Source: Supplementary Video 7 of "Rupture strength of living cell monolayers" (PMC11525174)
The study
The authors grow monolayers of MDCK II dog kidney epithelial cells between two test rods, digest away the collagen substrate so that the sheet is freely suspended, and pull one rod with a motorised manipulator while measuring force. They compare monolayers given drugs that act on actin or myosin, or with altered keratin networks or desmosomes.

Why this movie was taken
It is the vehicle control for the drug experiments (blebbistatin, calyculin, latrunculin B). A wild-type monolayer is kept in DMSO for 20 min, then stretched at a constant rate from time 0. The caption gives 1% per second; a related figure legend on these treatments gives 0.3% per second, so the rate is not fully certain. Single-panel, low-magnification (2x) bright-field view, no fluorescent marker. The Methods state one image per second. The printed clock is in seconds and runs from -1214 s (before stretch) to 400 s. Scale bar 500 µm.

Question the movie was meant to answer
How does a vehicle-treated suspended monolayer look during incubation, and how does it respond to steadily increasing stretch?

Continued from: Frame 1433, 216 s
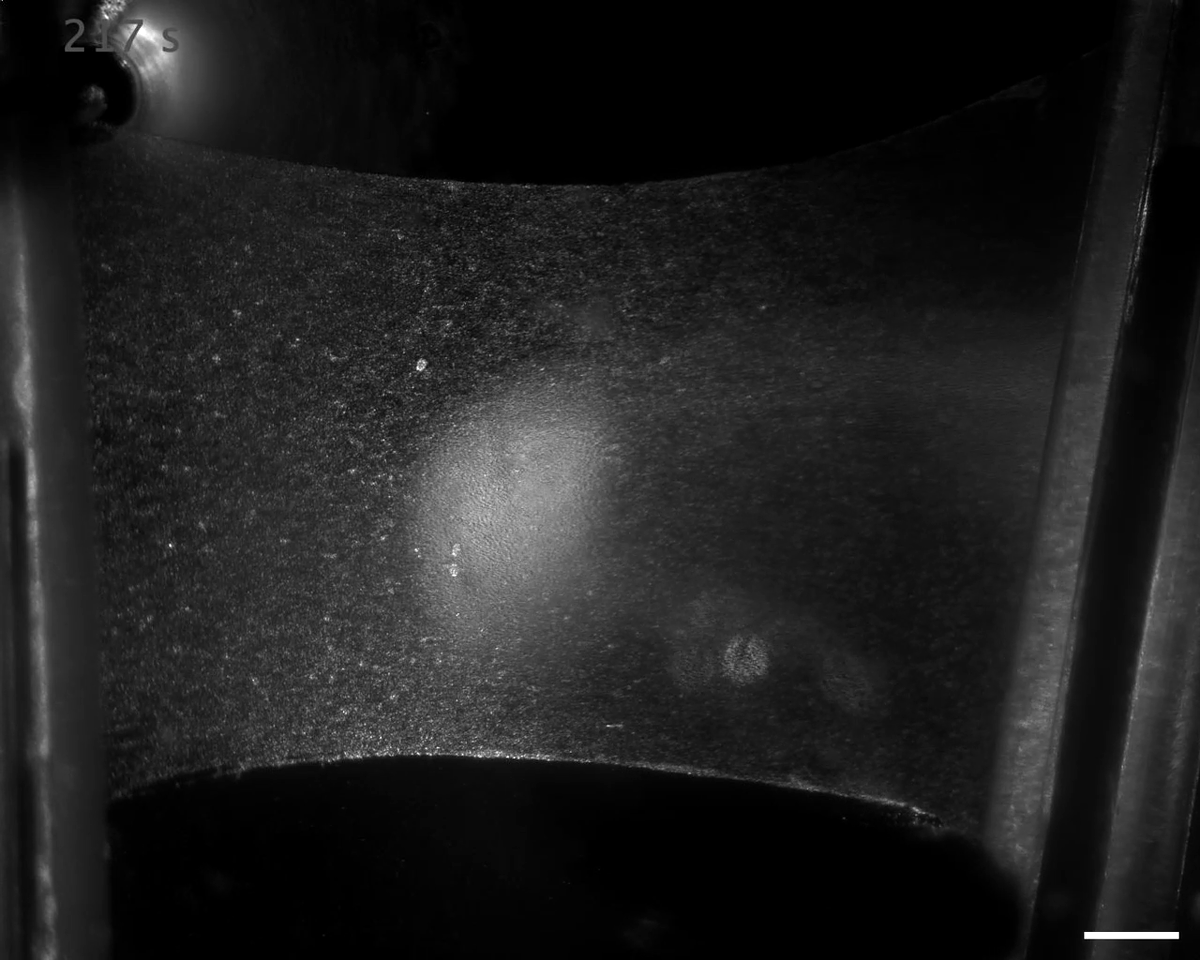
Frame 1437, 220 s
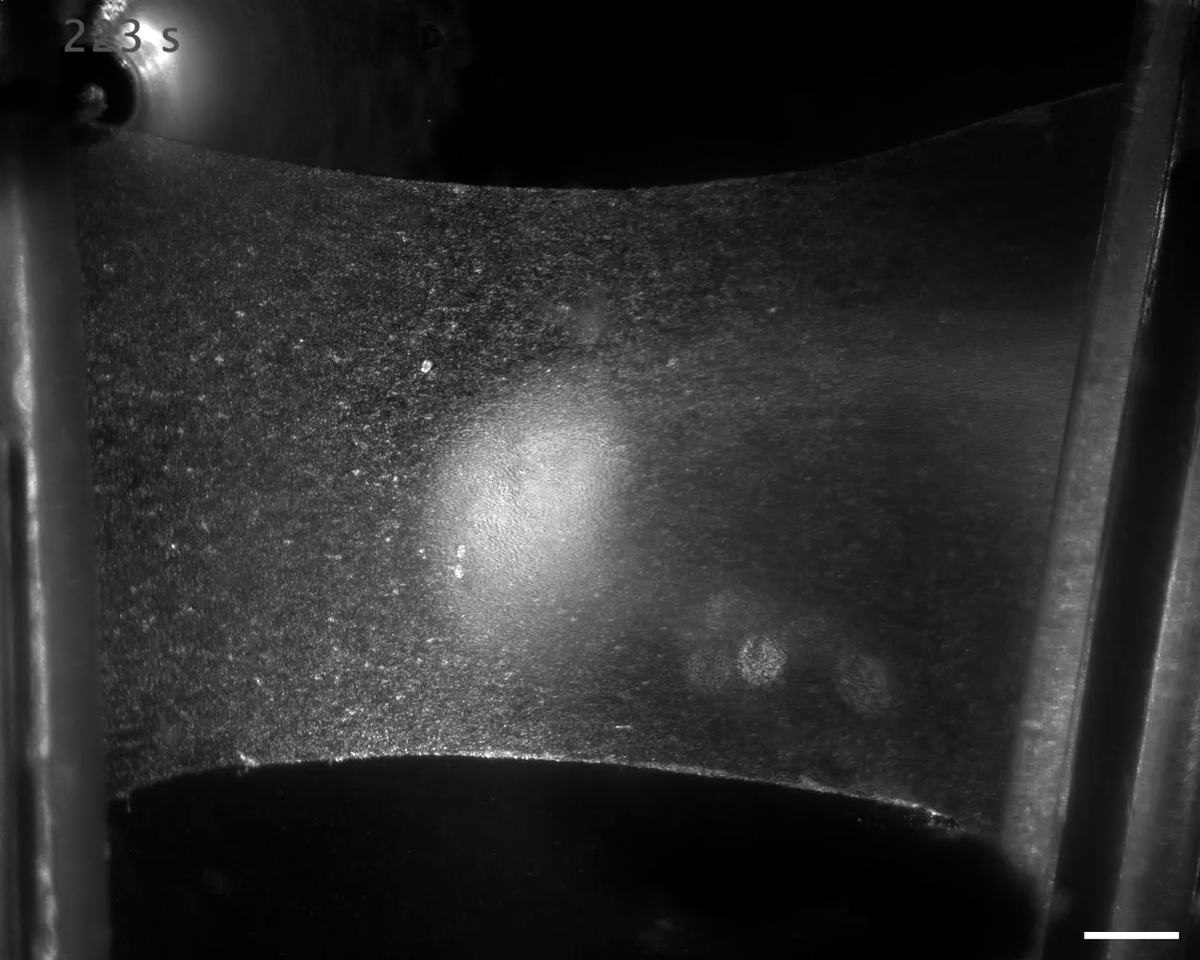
The sheet slips again at its edge where it meets the moving rod, while its interior cells keep stretching together. The span grows about 0.1 mm in 6 s on the clock, to roughly 5.1 mm, and marks at several distances from the fixed rod move about 2% farther from it.

The margin that had frayed near the moving rod pulls taut and shifts inward, its contact sliding about 0.2 mm along the rod between 217 and 220 s, faster than in the previous interval. Cells there have probably peeled off and recoiled, and the frayed tag now hangs inside the new edge. On the other margin, near the fixed rod, small frayed tags become distinct, perhaps edge cells whose junctions or anchorage have yielded.

Losing attachment at a corner shortens the line of cells that holds the load, so those still anchored beside it must carry more. No crack crosses the sheet; the general brightening is optical.

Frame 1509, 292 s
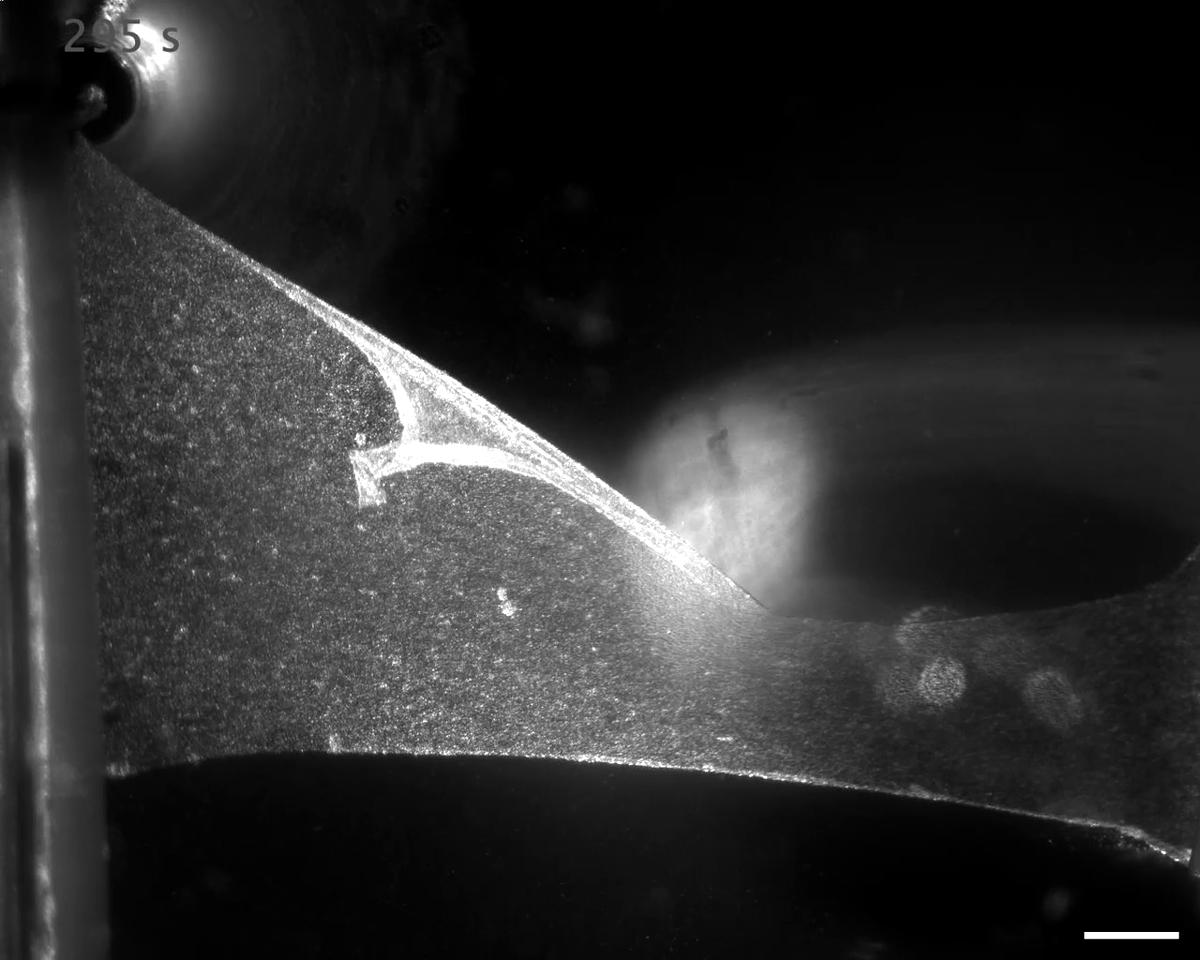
The monolayer tears, and the tear begins as a hole inside the sheet and not as a crack from its free edge. By about 247 to 250 s on the clock a gap opens against the moving rod, roughly half a millimetre inside the margin that had been slipping. It reaches about 0.45 by 0.3 mm by 259 s, then widens fast. The strip of cells left along the margin holds until about 268 s and snaps by 271 s, at roughly 260 to 270% strain between the rods.

This fits cells overloaded beside the rod, where extension had concentrated and attachment had slipped. Whether junctions, cells or rod attachment failed first is not resolved. The tear then runs across the pull, cutting deep within about 24 s before slowing, and leaves roughly a third of the width.

Released cells recoil as a coherent flap that folds onto the sheet, scattering more light where layers double, so most of their junctions still hold. Mid-sheet clusters stop advancing and shift toward the surviving margin, while marks along that margin keep advancing: load has moved there.

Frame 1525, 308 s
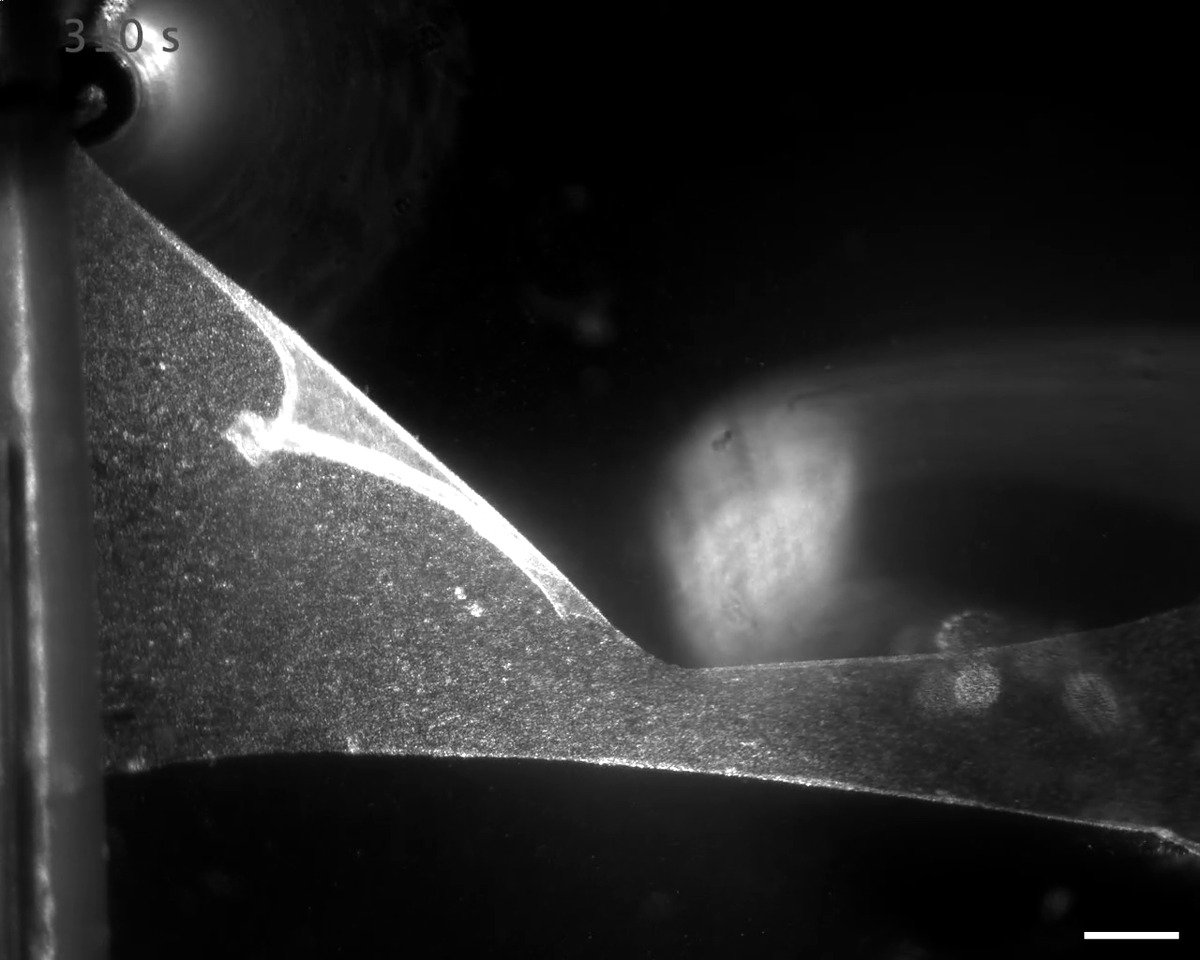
The tear reopens its attack on the surviving bridge. After about 6 s with little change, cells on the released side recoil rapidly from about 301 s on the clock: the folded flap snaps some 0.6 mm back toward the fixed rod, and the mid-sheet clusters follow by nearly 0.2 mm. The notch retreats with them and deepens toward the opposite margin, thinning the bridge from about 0.85 to 0.6 mm.

This stop-and-go fits a tip held by its strongest cells until load, redistributed with continued stretch, exceeds what their junctions or keratin networks can carry. Marks along the intact margin keep advancing smoothly, so new separation at the notch probably contributes more than simple necking, though single cells are not resolved.

A second weak place opens beside the fixed rod, just inside the intact margin: a dark speck lengthens into a slit about 0.15 mm long by 310 s. It lies along the pull, probably because cells still drawn toward the moving rod are parting from neighbours that are not.

The fast recoil shows that the cells still store elastic tension. The flap folds without breaking up, so most junctions behind the tear evidently hold.

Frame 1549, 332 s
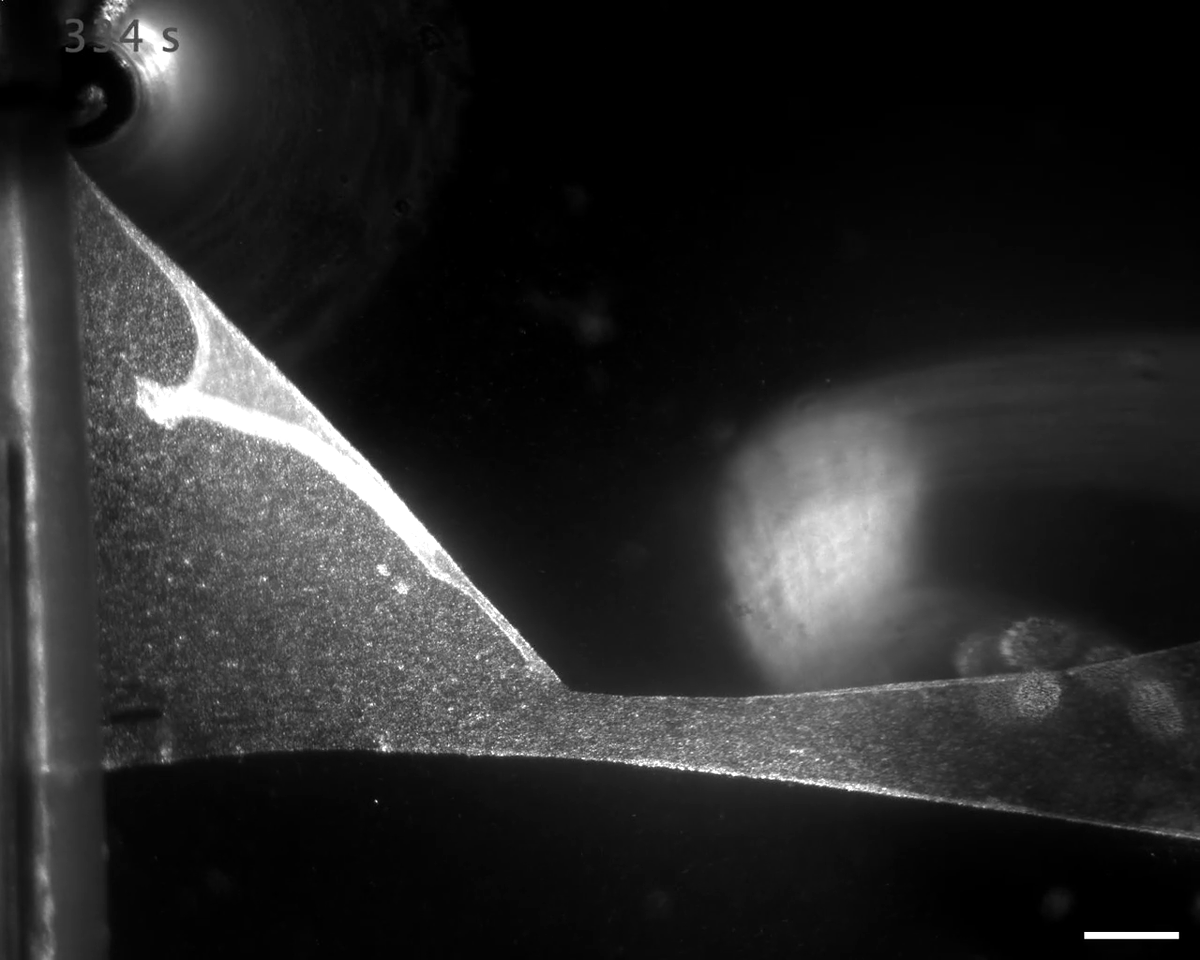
The tear keeps eating into the surviving bridge, still in stop-and-go fashion. The notch recoils between 310 and 319 s on the clock, stalls until about 325 s while the released sheet barely moves, then retreats again with a sharper corner, leaving a neck of roughly 0.35 mm. Separation has probably resumed at the tip, where the last cells receive load shed by those already freed. Overall the flap recoils about 0.5 mm and the mid-sheet clusters about 0.4 mm. The torn edge is pulled straight from the fixed rod to the notch, so its cells are probably under tension.

The slit beside the fixed rod grows along the pull, from about 0.15 to nearly 0.3 mm. On the intact margin next to it, a mark beside the rod and one over a millimetre along both move away by about 0.15 mm. Cells between them therefore hardly lengthen; tissue is probably slipping off the rod or stretching locally there, and parting along the slit from cells held back by the recoiling sheet. Anchorage now seems to yield alongside cell-cell cohesion, but the sheet remains connected.

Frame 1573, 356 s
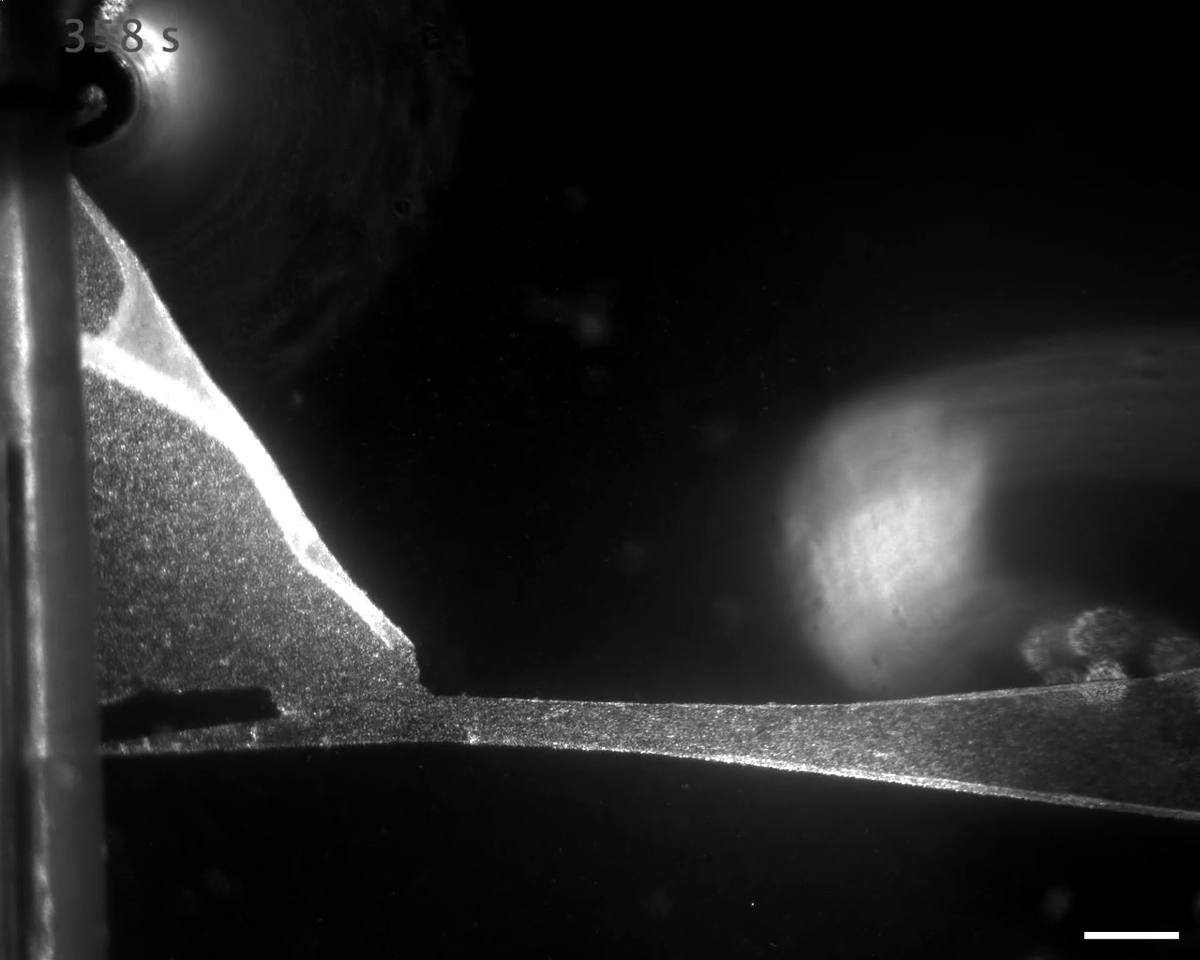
Failure now supplies nearly all the lengthening, from two sites converging on the same strip of cells. A slit beside the fixed rod, already about 0.3 mm long at the last note, grows to roughly 0.9 mm, fastest between 337 and 343 s on the clock. This supports local loss of anchorage near the intact margin: cells in front of the slit are drawn away, leaving only a narrow ribbon tied to the rod.

At the notch, a small gap opens just behind the corner around 346 s and has merged with the tear by 349 s, so cells probably separate slightly ahead of the tip. The notch retreats about 0.8 mm, more steadily than before, and the neck thins to roughly 0.25 mm.

Marks at both ends of the bridge advance about 0.45 mm, so its cells scarcely elongate. The released sheet meanwhile recoils toward the fixed rod, probably shearing the cells between slit and notch. That link shrinks from about 2 mm to under 0.8 mm but still holds.

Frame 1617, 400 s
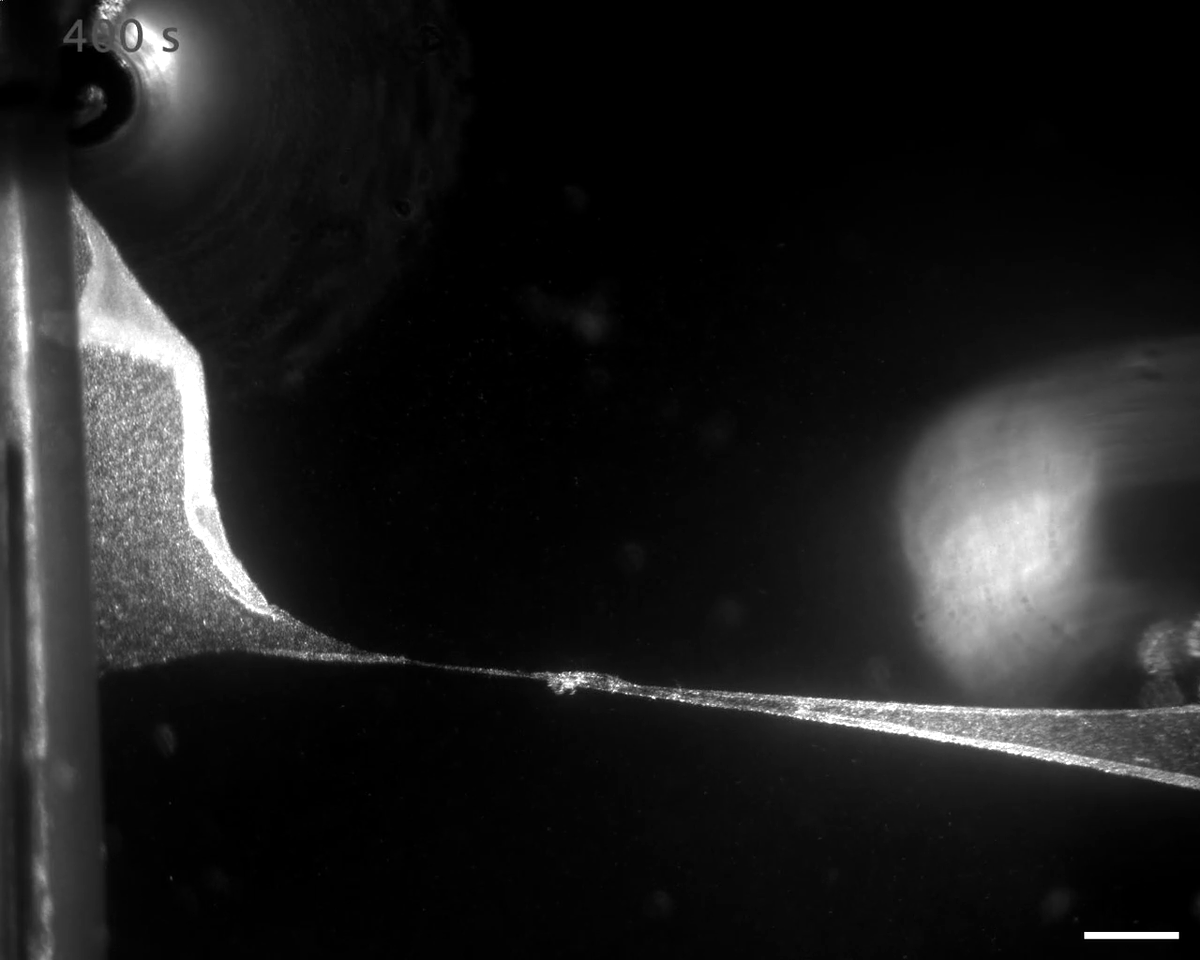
The sheet has all but separated, and by 400 s on the clock a single cellular thread carries the connection. After a brief stall, the slit runs on toward the notch by 367 s, and within the next 3 s the narrow ribbon loses its hold on the fixed rod. The torn flap recoils roughly 0.7 mm between 364 and 373 s, then barely moves. That burst shows the cells still held elastic tension.

The freed ribbon first trails from the surviving link with its loose end pointing back toward the rod (370 s), then springs over to the other side and shortens into a curled tag. It collapses onto the strand by 391 s, so its cells probably contract or recoil once unloaded.

From 373 s the strand between remnant and tag lengthens from about 0.8 to 1.4 mm, thinning to perhaps 30 µm, one or a few cells wide. Its cells may be elongating, sliding past one another or being drawn from the remnant. The bridge beyond also narrows and brightens, probably by folding into a cord. Persistent junctions, perhaps desmosomes with keratin, still hold, but rod strain no longer describes cell strain.

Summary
The suspended MDCK monolayer carries load through the actomyosin cortex, keratin and cell-cell junctions. From -1214 to -11 s in DMSO it stayed continuous but contracted slowly: the mid-sheet shortened about 5% along the rod axis, fastest in the first 200 s, and both margins crept inward, one by about 40 µm. The jump at about -7 s was a repositioning of the view.

Stretching lengthened the sheet near 1% per second, to about 5.2 mm by 223 s, with little narrowing. Interior cells shared the stretch evenly but received less than the rods imposed; the rest appeared beside the rods. One margin frayed and slipped along the moving rod at about 202–205 and 217–220 s. A hole opened against that rod, inside the margin, by about 247–250 s, and the strip outside it snapped at 268–271 s. The tear advanced in stop-and-go steps as released tissue recoiled and folded. A slit beside the fixed rod, visible by about 310 s, became a second failure site. The ribbon there broke free at 367–370 s, leaving one cellular thread at 400 s.

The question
The movie answers this clearly for tissue shape and partly for mechanics. During incubation the vehicle-treated sheet remains cohesive and contracts only a few percent, so DMSO causes no gross shape change or rupture. Under stretch it extends without a visible hole to roughly 240% strain between the rods, loses its margin at about 260–270% (271 s), and is almost severed by 400 s. The measured span supports 1% per second. Interior cells were stretched less: about twofold at 139 s and 2.4-fold at 217 s, against about 2.4-fold and 3.1-fold for the span. Force, cell thickness, single-cell shape and the molecules bearing load are not shown, so the movie cannot tell whether actomyosin or keratin dominates, or whether junctions, cells or rod attachment break first.

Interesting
1. Tissue beside the rods supplies much of the lengthening: about 0.5 of 1.2 mm added between 142 and 217 s. The first hole later opens in the zone at the moving rod. Cells there may be overstretched, or sheet may peel off the rods. Confidence: high in the uneven stretch, low in its cause. Test: track fluorescent nuclei across the whole attachment in wild-type and keratin-altered sheets.

2. The slow contraction in DMSO is probably driven by myosin, since tension in MDCK monolayers depends on it (PMC4043320). In the paper's blebbistatin movie the mid-sheet instead lengthened by a few percent and one margin moved outward by about 40 µm. Confidence: high in the movement, moderate in the cause, with one sheet each. Test: repeat incubations with force recording, with and without blebbistatin.

3. The last thread lengthened from about 0.8 to 1.4 mm in under 30 s. Its cells may elongate, slide past one another or be drawn from the remnant. Confidence: high in the lengthening, low in the mechanism. Test: image labelled membranes, keratin and desmosomes at higher magnification, comparing desmosome-deficient sheets.

